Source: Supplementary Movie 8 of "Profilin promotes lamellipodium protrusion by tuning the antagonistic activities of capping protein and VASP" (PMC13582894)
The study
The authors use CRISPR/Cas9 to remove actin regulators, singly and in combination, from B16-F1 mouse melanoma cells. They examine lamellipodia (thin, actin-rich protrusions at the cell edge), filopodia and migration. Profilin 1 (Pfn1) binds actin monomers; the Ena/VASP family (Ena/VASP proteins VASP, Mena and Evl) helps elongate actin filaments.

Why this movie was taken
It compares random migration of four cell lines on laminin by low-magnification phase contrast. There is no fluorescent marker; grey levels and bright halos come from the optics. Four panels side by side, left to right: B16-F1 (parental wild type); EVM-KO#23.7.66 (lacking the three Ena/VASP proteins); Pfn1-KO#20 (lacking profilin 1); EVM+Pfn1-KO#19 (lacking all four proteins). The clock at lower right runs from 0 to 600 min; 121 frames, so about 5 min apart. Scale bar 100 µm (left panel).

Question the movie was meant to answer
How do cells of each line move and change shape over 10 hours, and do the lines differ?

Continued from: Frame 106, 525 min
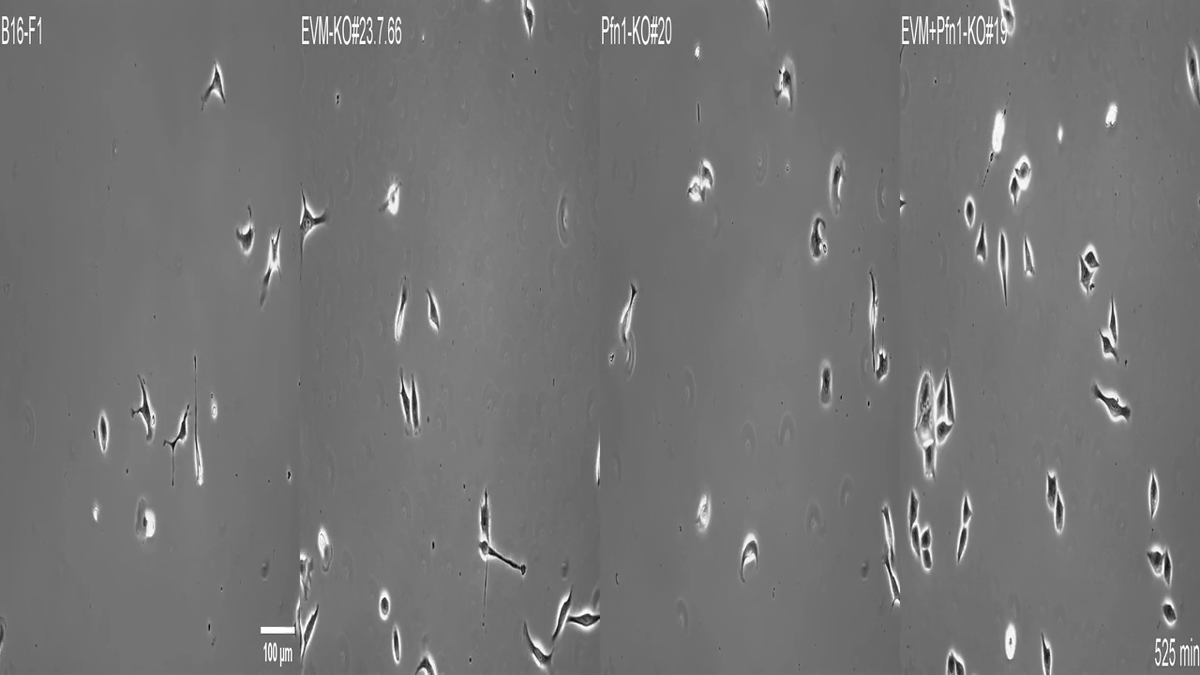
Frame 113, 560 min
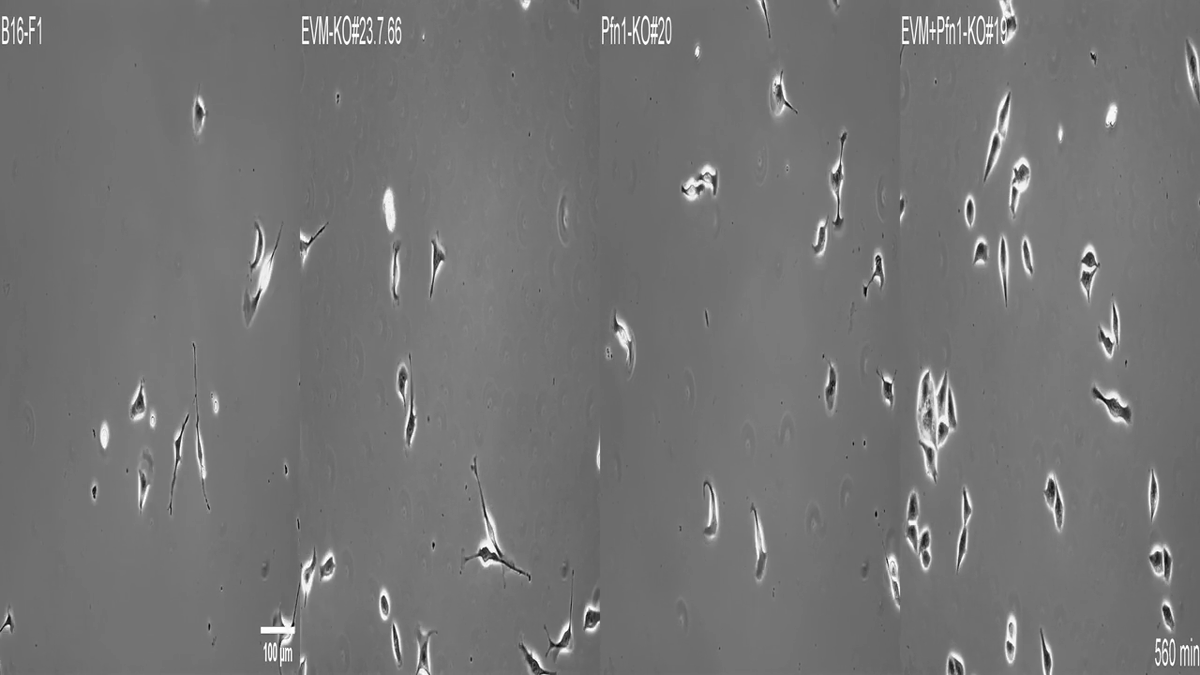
In the quadruple knockout, the spindle that rounded up by 510 min becomes two end-to-end spindles by 550-560 min, so it had probably rounded for mitosis, with its thin strands as retraction fibres marking the old adhesions. The daughters lie along the line those strands held. Another bright oval becomes two touching bodies by 560 min. These daughters re-elongate but stay adjacent, and most neighbours hold position.

Without Ena/VASP, the two parallel spindles slide apart: one contracts toward its upper end as the other shifts downward. A nearby cell advances with a broad front, drawing out a tail by 550 min. The longest spindle loses its lower tail by 550 min yet regrows a long upper process by 550-560 min, so its failed anchor was replaced.

In the wild type, the long-tailed cell extends a second process opposite its anchored tail, perhaps renewing the tug-of-war, while another spreads a wide, flat front beneath a bright body.

Pfn1-KO cells still remodel with modest travel: one collapses by 530 min and reopens nearby, and a crescent becomes two-ended.

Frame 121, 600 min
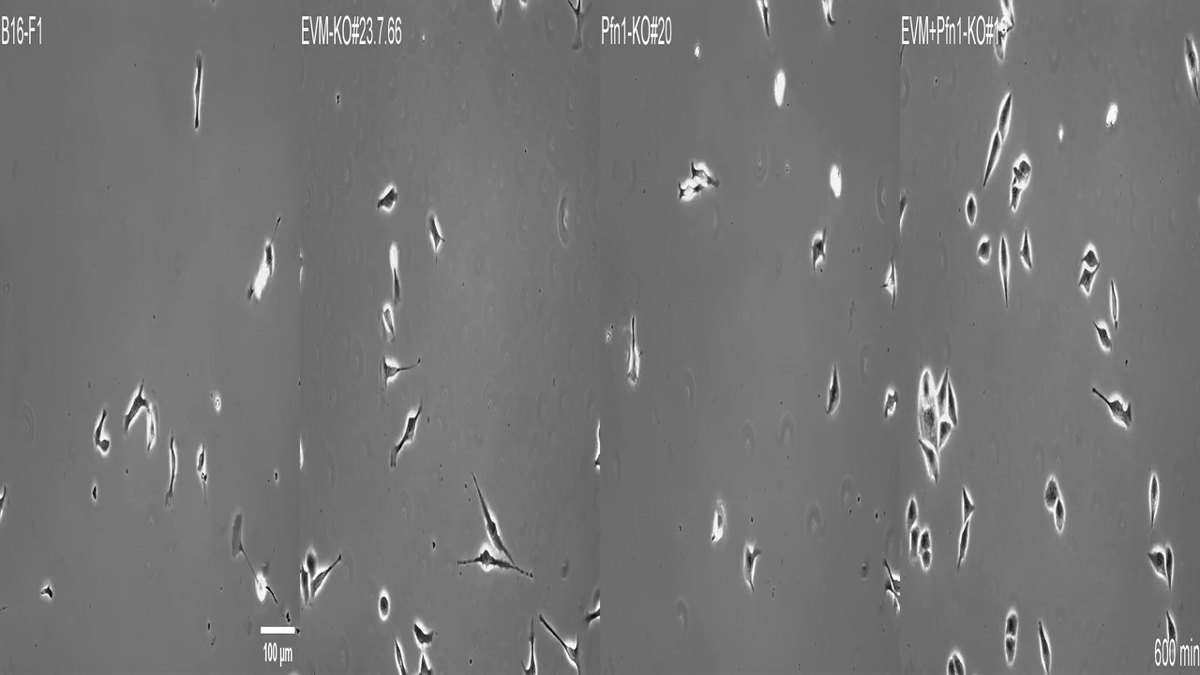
Wild-type cells still couple protrusion to rear release. One cell pushes a broad, flat sheet ahead of its bright body by 585 min, then stretches to a thin neck, so the front outruns a rear that has not yet followed. The two-ended long-tailed cell loses its upper anchor between 585 and 595 min and collapses near its lower end, settling its tug-of-war. A bright oval becomes two adjoining cells by 580-585 min.

Without Ena/VASP, a bright oval and a spindle form a drawn-out chain that resolves into three bodies by 595 min, probably including a division hidden by contact. Below, one cell of a touching pair grows a side process and parts from its partner.

In the Pfn1 knockout, two cells round up by about 585-590 min, through mitosis or contraction.

Quadruple knockouts end almost where they were. Over 10 hours, cell bodies shift on average about 41 µm per hour in the wild type, 39 without Ena/VASP, 28 without profilin 1 and 7 without all four. Losing both together therefore costs far more than either loss alone in these fields, despite continued division, although this is one clone per genotype and few cells, with tracks broken at contacts.

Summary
These melanoma cells crawl by pushing out actin-driven fronts on laminin, building tension along the body and releasing the rear. Wild-type cells cycle through all three steps. One crescent travels about 90 µm from 155 to 190 min, others stall between opposed processes until one anchor fails (370-385 and 585-595 min), and front and rear often swap. Three times a front outruns its body and the thread between them breaks, stranding a fragment (about 45, 155-160 and 475-480 min).

Cells lacking Ena/VASP also travel, but often as long spindles whose tails hold and then collapse abruptly, as at 120-125 and 330-335 min. They can still form broad fronts and rebuild lost processes.

Pfn1-KO cells extend, contract and reopen repeatedly, mostly with modest displacement. Cells lacking all four proteins change shape and divide, for example around 150, 260 and 355 min, but scarcely leave their starting places by 600 min.

Several collapses into bright balls proved to be mitotic (Pfn1-KO near 35-65 and 185-225 min, wild type 375-420 min, quadruple knockout 510-550 min), so rounding alone does not report contraction. Apparent cytokinesis in all four lines and abrupt tail release in three show that contractility persists. The likely shortfall in the least motile cells is protrusion that is sustained, directed and coupled to adhesion, although actin and force were not measured.

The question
The movie answers largely, for these fields. Cell bodies shift on average about 41 µm per hour in the wild type, 39 without Ena/VASP, 28 without profilin 1 and 7 without all four, comparing positions 60 min apart. The latter two lines also differ in shape: Pfn1-KO cells alternate between crescents, ovals and spindles, while quadruple knockouts are mainly ovals or short spindles beside their apparent daughters.

The near-immobility of the quadruple knockout is clear and exceeds the effect of either loss alone. The ranking of the others is less certain: fields hold few cells, tracks break at contacts, shape changes move a cell's centre, and each knockout is a single clone. The Pfn1 deficit recurs in three clones of the companion Supplementary Movie 2 (17-20 µm against 36 µm per hour). The Ena/VASP result needs caution, because the same clone was reported to crawl much more slowly than wild type on laminin, 0.47 or 0.43 against 1.44 µm/min for the two triple-knockout clones (PMC7239657). No rescue or lamellipodial detail is shown.

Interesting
1. Quadruple-knockout daughters stay close, as after the divisions near 150 and 355 min. Daughters elsewhere vary: one Ena/VASP-knockout pair parts within 15 min (305-320 min), another after about 160 min (130-295 min), and a third, born at 270 min, is still adjacent at 600 min, as are wild-type daughters born at 420 min. Weak traction or cell-cell attachment could explain staying. I am fairly sure of the lack of dispersal in the quadruple knockout, but pairing alone does not set it apart. Tracking lineages, blocking cell-cell adhesion and re-expressing Pfn1 or VASP would test it.

2. Ena/VASP-knockout tails stay anchored for long periods, and the longest spindle loses and regrows processes between 445 and 560 min. Slow adhesion turnover or unresolved competition between fronts could do this. I am moderately sure it recurs, but wild-type cells also form tails. Measuring tail lifetimes, imaging paxillin and using traction microscopy with mild myosin inhibition would separate these ideas.

3. One quadruple-knockout cell rounds, lengthens at 345-365 min and shows two pale spots, yet does not part and spreads slowly as one rounded body. Cytokinesis may have failed, leaving two nuclei. I am unsure, because it is one cell among many that divide normally. DNA and membrane markers, with counts of binucleate cells in each line, would test it.

